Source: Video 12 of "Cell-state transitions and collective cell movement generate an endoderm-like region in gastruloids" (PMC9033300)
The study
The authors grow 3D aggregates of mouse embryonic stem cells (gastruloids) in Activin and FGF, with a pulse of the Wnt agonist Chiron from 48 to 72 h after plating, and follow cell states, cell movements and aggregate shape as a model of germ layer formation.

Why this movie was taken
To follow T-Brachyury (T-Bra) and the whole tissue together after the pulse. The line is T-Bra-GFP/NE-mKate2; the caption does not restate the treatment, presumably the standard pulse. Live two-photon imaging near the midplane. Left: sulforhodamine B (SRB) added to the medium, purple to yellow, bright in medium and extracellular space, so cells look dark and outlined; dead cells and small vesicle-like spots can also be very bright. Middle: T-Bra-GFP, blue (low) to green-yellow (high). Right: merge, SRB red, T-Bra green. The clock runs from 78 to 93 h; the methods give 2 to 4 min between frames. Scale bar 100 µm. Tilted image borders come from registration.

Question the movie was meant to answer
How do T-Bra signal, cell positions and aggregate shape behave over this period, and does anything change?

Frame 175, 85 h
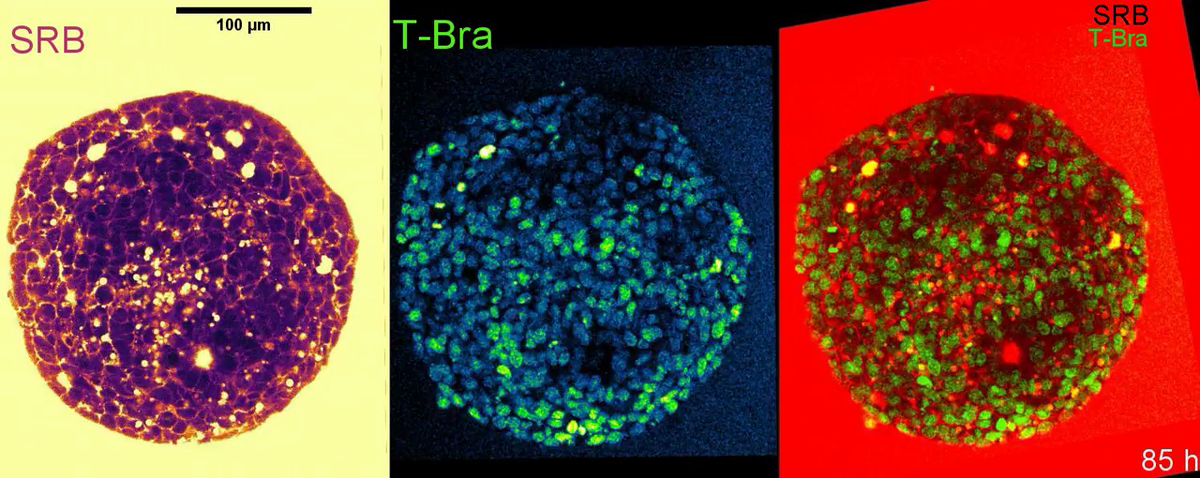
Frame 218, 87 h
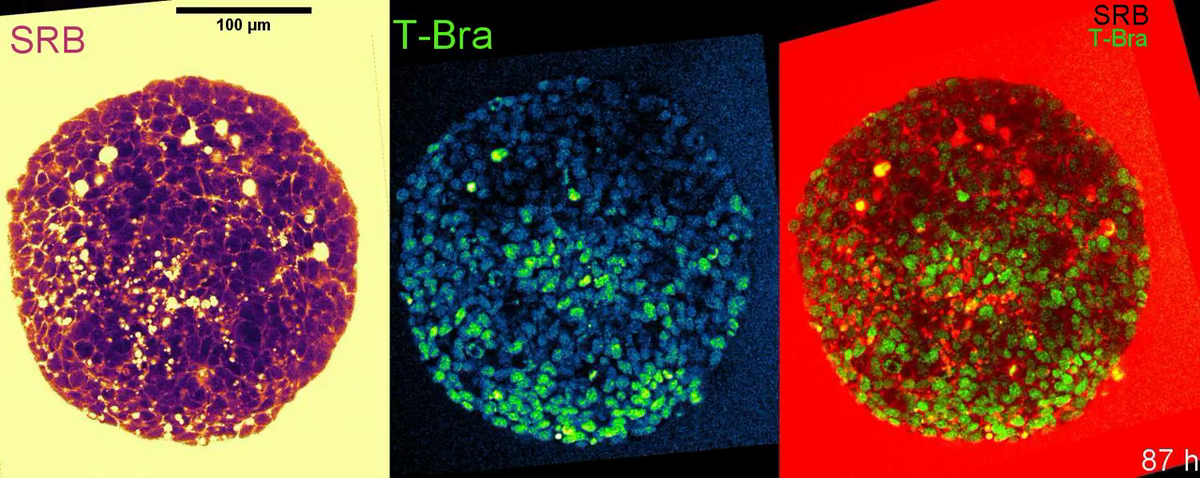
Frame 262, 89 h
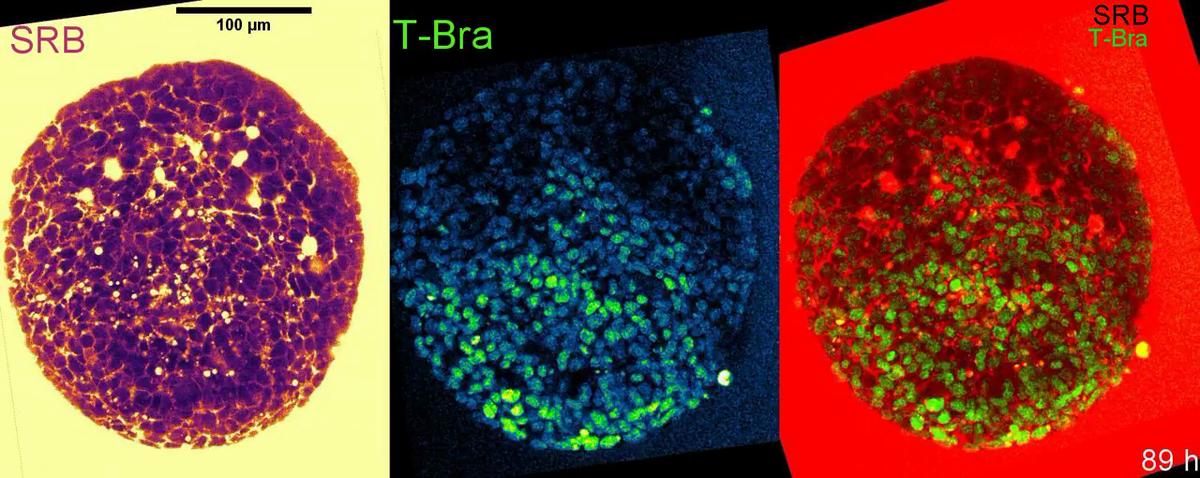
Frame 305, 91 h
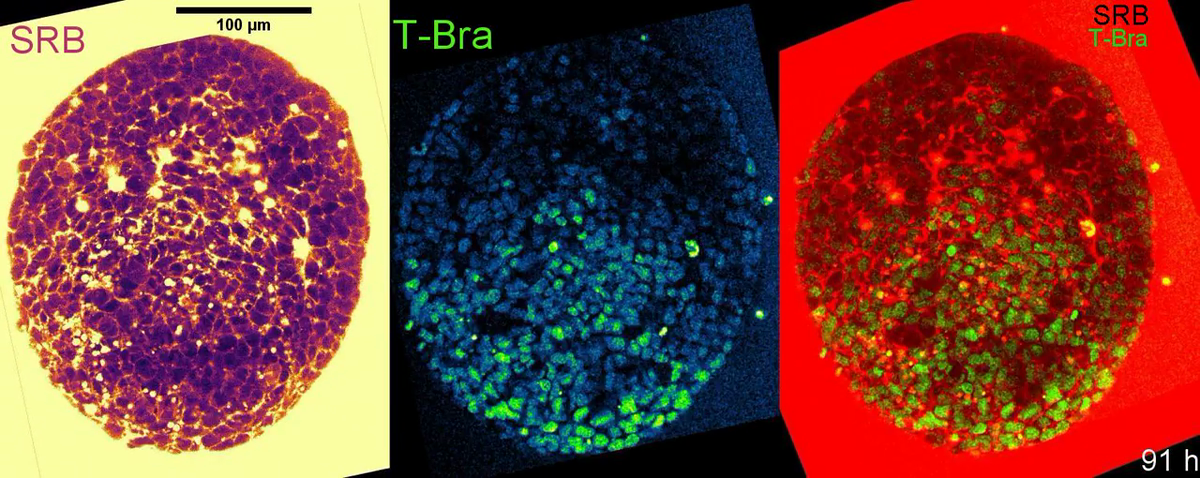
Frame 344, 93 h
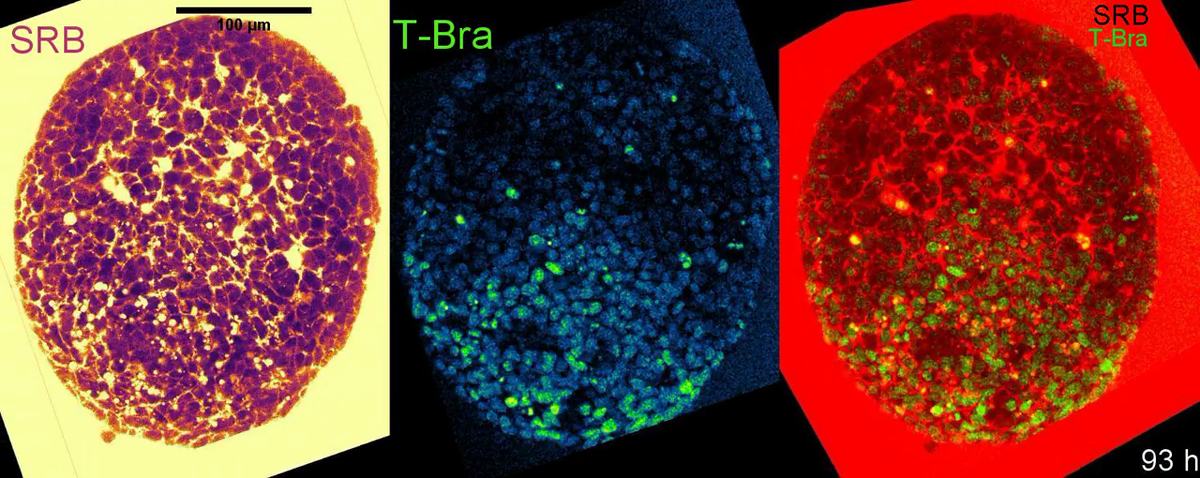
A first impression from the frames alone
Almost all new length appears beyond the debris bodies, at the end opposite T-Bra. Seen: the large SRB-bright bodies serve as internal landmarks. By eye, the distance from them to the T-Bra-rich rim stays roughly constant, while the tissue between them and the cap tip more than doubles in depth. This does not depend on where registration anchors the image. Established: the T-Bra pole is usually treated as the elongating posterior end of gastruloids. Inference: early elongation here may be cap filling by flank-derived cells, not posterior extension.

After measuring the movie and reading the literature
Early gastruloid lengthening appears opposite the T-Brachyury pole
Measured against bright internal debris between about 85 and 91 h, nearly all the new length of this one stem-cell aggregate lies opposite the T-Brachyury pole, and part of the reason is a known circulation in which the core and its debris move one way while outer cells move the other.

The observation is right for this aggregate; the interpretation is only partly supported, because the decisive test, following flank cells to the tip, was not possible, and the nearest substitute went against it: only 292 of 1,867 points in the late cap trace back in the plane to outside the early cap, all at its sides.

Cell-sized bright bodies, probably dead cells, lie under the T-Bra-poor surface at 85 h and can be followed to 91 h. For 4 of 4 secure bodies the cap side gains more than the T-Bra side; for 3 of 4 the T-Bra side does not lengthen. The flank body gains on both sides. Area beyond the bodies doubles while the rest loses 6%. These are distances within a frame, so registration is not the cause.

Assuming rotational symmetry, the cap grows about 3.2-fold while the whole grows 24%. Optical flow shows the core moving towards the T-Bra pole and upper rims moving the other way, and rim tissue enters the cap by about 44-60 um relative to the bodies. Two methods agree and recover an imposed recirculation; the authors' velocity movie agrees. But the right rim is weak at mid-depth and reversed lower down, modelled rim flow explains 42-46% of the volume gain, and the area budget does not close. Division in the cap, arrival from outside the plane, and debris slipping through tissue all remain possible. Because the core carries the debris away, cap depth is not a pure measure of added tissue.

The split repeats in tracked bodies of videos 8 (3 of 3) and 13 (5 of 5), but these are survivors of 19 and 22. Video 9 could not be tracked. Video 14, at 90 h and later, is mixed (5 of 8), with most bodies gaining on both sides. In videos 9 and 13 the opposite tip also grows out, leaving the field from about 84-89 h, so timing differs between aggregates and no general early phase is shown.

The source paper reports the recirculation, and its absence without the pulse. It removes dead cells before computing flow and, where I read, does not divide length between the ends. What is left as new is that split. Tracking rim nuclei in 3D or photoconverting flank cells would test where the cap cells come from.

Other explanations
Shares below are the chance of being the main cause of the cap gain.
1. Local division, swelling or widening gaps in the cap (about 20%). For: in-plane stretch and divergence, small in-plane influx. Against: it needs about 3.2-fold cap volume in about 6 h with none in the rest. Not tested by counting divisions.
2. Debris moving through tissue rather than marking it (about 15%). For: a ring around body 6 moves 26 px along its track while the body moves 42; body 4, 22 against 29 px. Against: flow at the bodies recovers most of their axial motion (for body 6, 33-36 of 42.5 px), although the bodies themselves dominate that signal; core tissue moves the same way.
3. Focal-plane change or tilt (about 10%). For: a single plane, and the lateral body 10 differs. Against: cell-sized bodies stay in plane for hours, and two other aggregates repeat it.
4. Wrong linking (under 5%): crops show continuous bodies 4, 7, 10; body 6 dims once near frame 238.
5. Registration drift: excluded for distances within one frame.
6. Extension at the T-Bra pole in this aggregate and window: against, that side does not lengthen.

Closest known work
Nearest opened: PMC9033300 (the source), which has the same recirculation, and the authors' flow movie of this same aggregate. Left as new: the debris-based split of length, area and modelled volume between the two ends. PMC10866519 (opened by keyword): elongation by convergent extension; its Discussion cites Gsell et al. (bioRxiv 2023.09.22.559003, Marangoni-like tissue flows) for rotational flows in gastruloids. Gsell et al. may contain this result; the search did not return it and it was not read. PMC5702072 (abstract only): T/Bra localises to one end and gastruloids elongate like the posterior embryo. PMC12687332 (abstract opening only): a larger anterior domain in one medium.

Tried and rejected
Bodies 1, 2 and 5 (merge or vanish), left-rim links 9, 11, 13 (merge), and all tracks in the T-Bra half (lost), a check. The in-plane area budget as sole test: it does not close. Debris-depth percentiles in video 9: unstable, falling and rising with mask and merging, no trend used. My first draft read video 14 as tip-biased from medians of position; the per-body gains show 5 of 8 back-biased, so I withdrew the claim that the T-Bra pole lengthens only later. A check returned nothing; a check lost its calibration, rerun in a check. Tracking of rim nuclei was not done.

